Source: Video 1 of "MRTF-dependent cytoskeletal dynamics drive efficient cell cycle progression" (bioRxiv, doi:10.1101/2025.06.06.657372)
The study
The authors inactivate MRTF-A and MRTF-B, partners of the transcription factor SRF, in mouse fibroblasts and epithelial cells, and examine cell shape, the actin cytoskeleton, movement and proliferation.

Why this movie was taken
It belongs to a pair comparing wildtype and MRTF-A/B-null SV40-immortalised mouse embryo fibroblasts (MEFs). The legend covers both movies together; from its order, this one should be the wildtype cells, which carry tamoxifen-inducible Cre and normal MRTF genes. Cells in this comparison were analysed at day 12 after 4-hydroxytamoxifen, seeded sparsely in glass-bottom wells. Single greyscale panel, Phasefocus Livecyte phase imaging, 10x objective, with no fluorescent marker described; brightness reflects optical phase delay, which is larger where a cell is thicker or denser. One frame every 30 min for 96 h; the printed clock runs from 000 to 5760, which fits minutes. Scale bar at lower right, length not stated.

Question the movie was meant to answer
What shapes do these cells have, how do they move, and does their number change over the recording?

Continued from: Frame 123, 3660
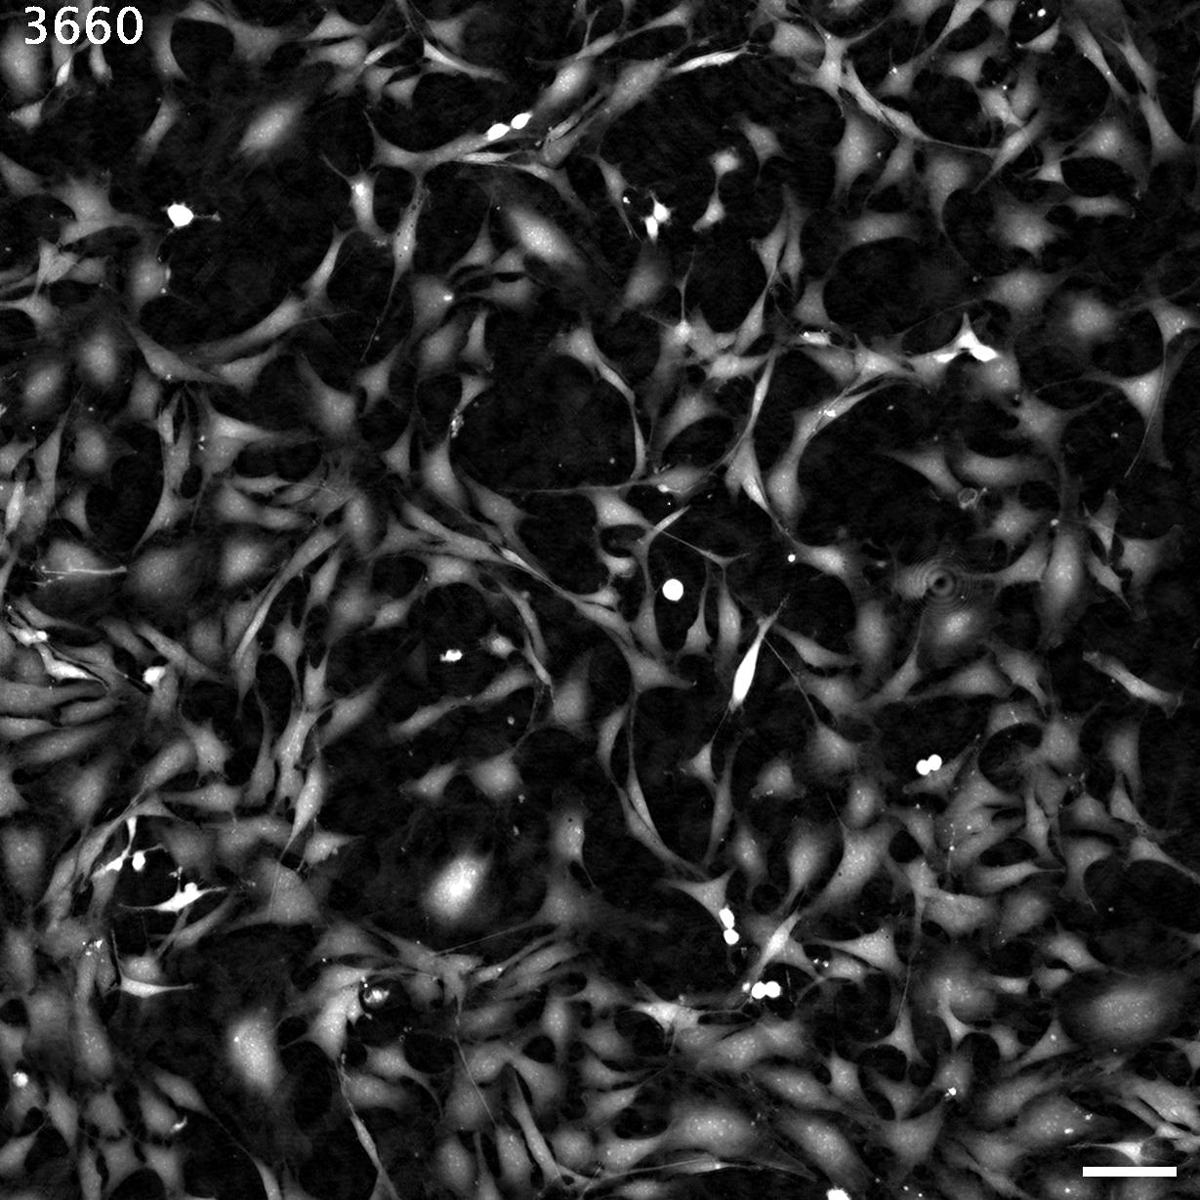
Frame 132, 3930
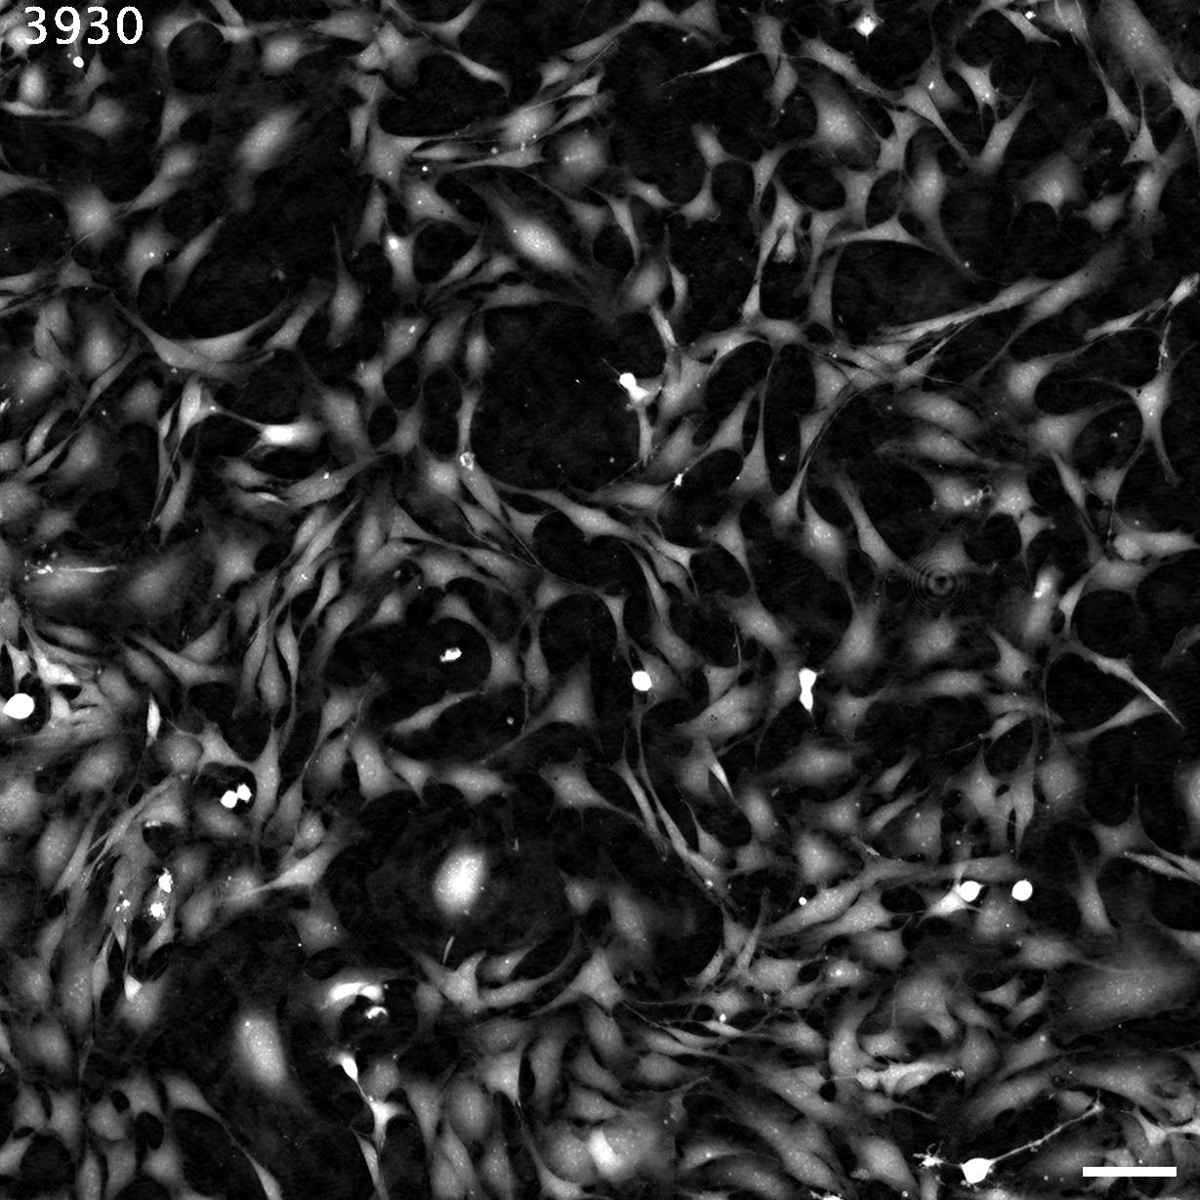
The fibroblasts keep dividing, and one cell cleaves without ever becoming a clean sphere in the frames. Right of centre, a dense spindle at clock 3660 is a two-lobed body by 3690. At 3720 the lobes are already elongating and putting out processes, at 3780 a thin margin fans out beside a still dense body, and by 3840 flat cells lie side by side there. Rounding and furrowing evidently fit inside one 30 min interval, with re-adhesion following within two hours.

Just up and to the left, a sphere at 3660 is already two wedge-shaped daughters by 3720 and slender crawling cells by 3780. To the lower right, two separate spheres appear between 3900 and 3930, probably neighbours entering mitosis independently.

In the lower-left patch, division is followed by death: a sphere at 3720 is a pair by 3750 and two wedges at 3780, but both re-round by 3810, turn granular by 3840 and stay condensed through 3930. Something in or just after that mitosis was probably lethal; its cause is not visible. The dense ellipsoidal giant still has not divided. Parallel strands extend further through the lower right, yet broad gaps edged by stretched, curved cells persist, consistent with contractile tension and weak sheet-forming adhesion.

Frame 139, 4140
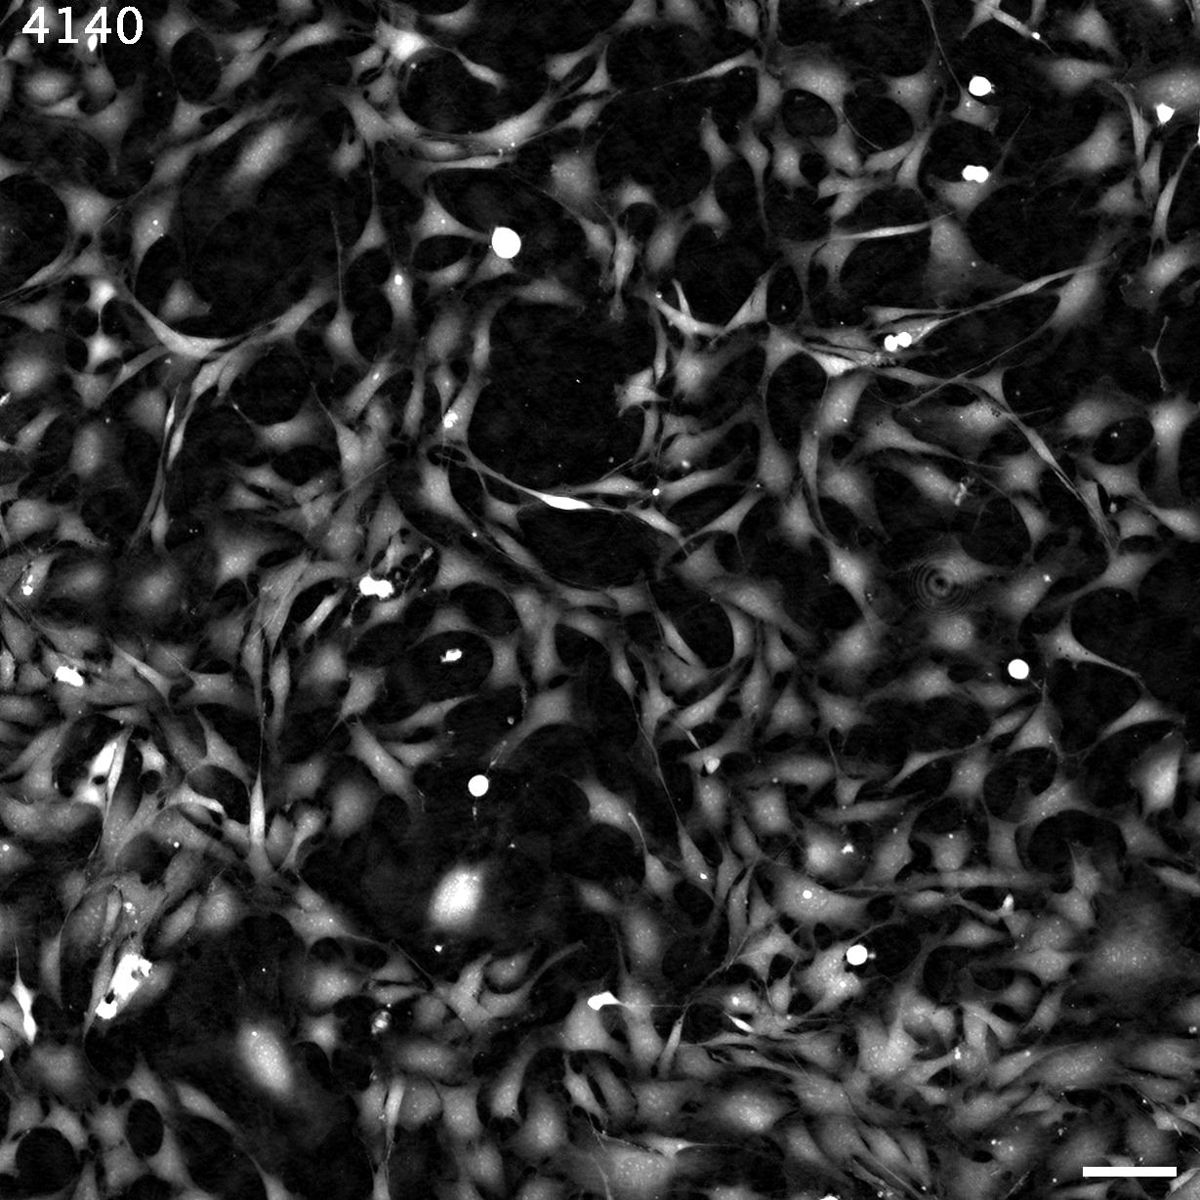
The fibroblasts are still cycling quickly at this higher density, and another large cell enters mitosis. In the upper centre, a big elongated cell stays spread through clock 4080, contracts to a dense teardrop by 4110 and is a large sphere by 4140, so adhesion release and cortical rounding take about an hour even at this size. Its cleavage is not yet visible.

The two lower-right spheres at 3930 look like separate pairs by 3960 and are spreading by 3990, supporting independent mitoses. In the lower-left patch, a sphere at 4080 is a pair by 4110 and two flattening cells by 4140.

Nearby, the granular clusters persist while an adjacent cell rounds by 4080. By 4140 a bright, lumpy mass with holes lies there; division among debris, engulfment or further death could explain it. The ragged corpse and dense ellipsoidal giant are unchanged. Curved cells still border large gaps, so proliferation has not produced a closed sheet.

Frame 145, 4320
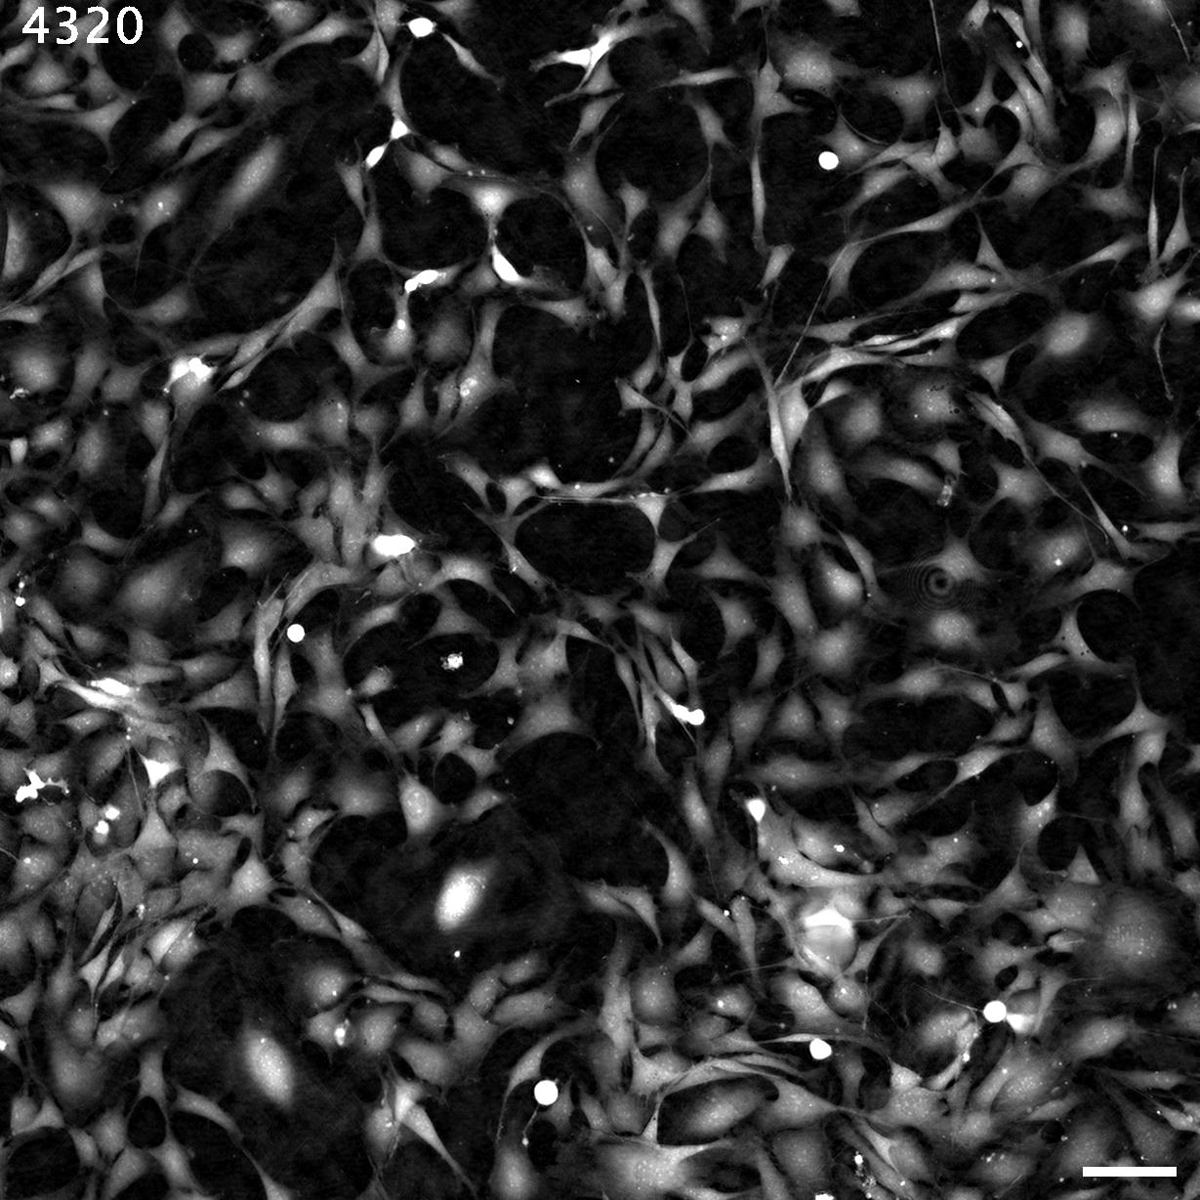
The large upper-centre fibroblast completes a bipolar cleavage: its sphere persists through clock 4170, is a clean pair by 4200–4230, and gives two tapered daughters that pull apart and send out processes by 4320. The third dense body beside them is a neighbour, linked to the mitotic cell by a thin strand: it contracts to a spindle at 4230, rounds by 4260, is paired by 4290 and is still compact at 4320. Two adjacent cells thus divide within an hour and a half of each other. The large cell's rounded stage lasts only about an hour, unlike the earlier delayed giant.

Ordinary cells re-adhere faster. At the lower right, a sphere at 4140 is a pair by 4170, two wedges pulling apart by 4200, and flattened by 4230. Right of centre, a long-tailed cell thickens at 4260, rounds by 4290 and is lobed by 4320.

The lower-left mass with holes loses its density by 4230, leaving spread cells there. Because it followed a rounded cell, this favours a division with respreading daughters over death, although small condensed fragments remain beside it. The ragged corpse and ellipsoidal giant persist. Gaps remain open despite the continuing mitoses.

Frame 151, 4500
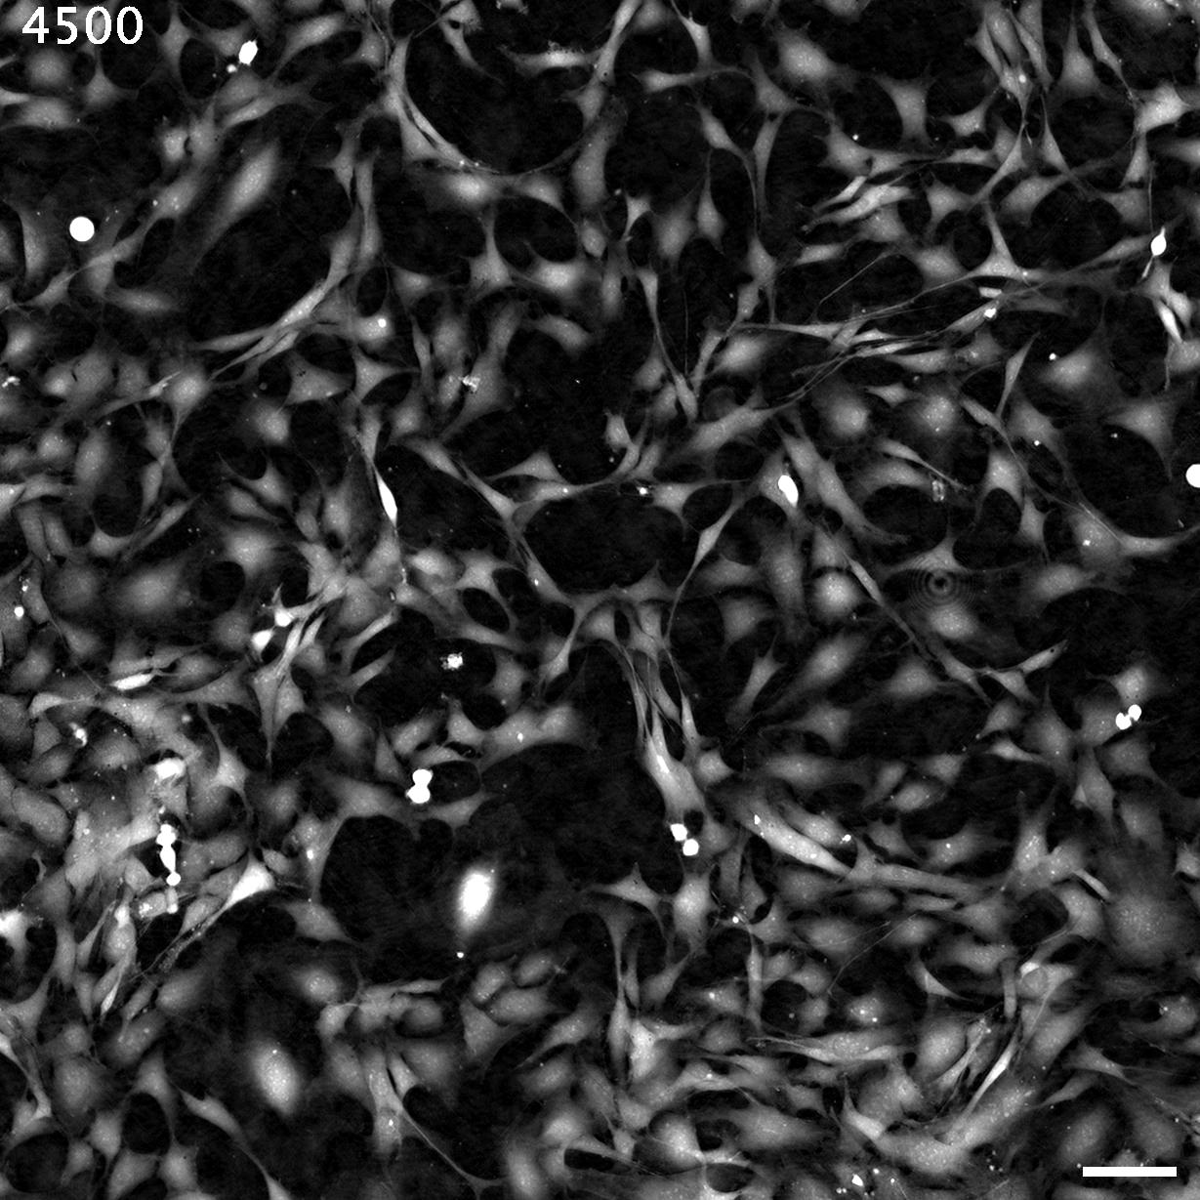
The fibroblasts keep turning over rapidly, and several go from crawling shape to cleavage within about an hour. On the right, a tailed, dense cell at clock 4440 is a sphere by 4470 and a pair by 4500; at the lower tip of the central strand, a thickened cell follows the same schedule. Nearby, an earlier pair at 4380 becomes two wedges with processes by 4410 and is flattening by 4440. Daughters thus rebuild adhesion and polarity almost at once, even amid neighbours.

Near the lower edge, a sphere with one retraction fibre at 4320 becomes a branched chain of beads at 4350, which gives two flattened cells by 4380–4410. The beading is therefore a brief stage of blebbing daughters spreading along old attachments, not fragmentation. A similar chain in the lower-left patch at 4500 also follows a sphere, at 4470, so division is likelier there too, but older granular debris beside it leaves this open.

The large upper-centre daughters flatten. The ellipsoidal giant stays dense and undivided, while the ragged corpse persists. Large gaps still separate strands and curved cells.

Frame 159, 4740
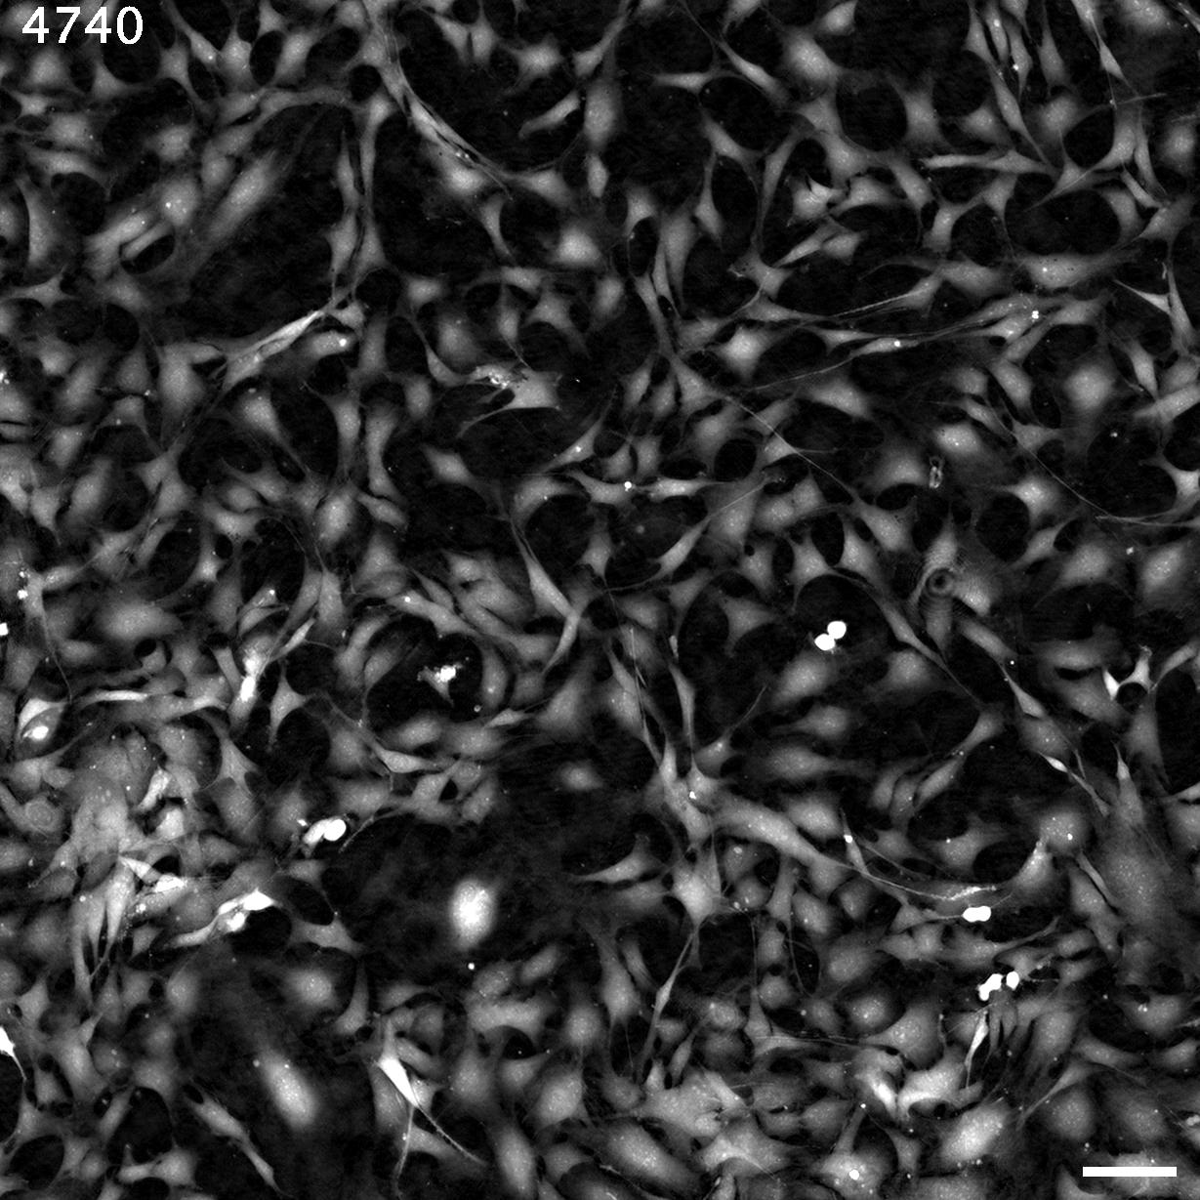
The fibroblasts go through a dense wave of asynchronous divisions on the crowded lower-left side, with no visible slowing of mitotic entry. Beside the large gap, a sphere at clock 4590 has become lobed bodies by 4650. Its dense, tapered neighbour at 4620 rounds up by 4650, is two-lobed by 4710 and is respreading by 4740. The touching pair present at 4500 is two wedges by 4590 and nearly flat by 4650, so adhesions still re-form within a couple of hours. Right of centre, another cell stays spherical from 4650 to 4710 and is paired by 4740.

The lower-left beaded chain loses its form by 4590 but leaves granules, so respreading daughters and fragmentation both remain possible. The ragged corpse now abuts a tapered process, perhaps a neighbour contacting or engulfing it. The ellipsoidal giant remains undivided.

Cells have subdivided the central gap, but they bridge it as separate curved spindles and triangles, so occupancy rises without a closed sheet forming.

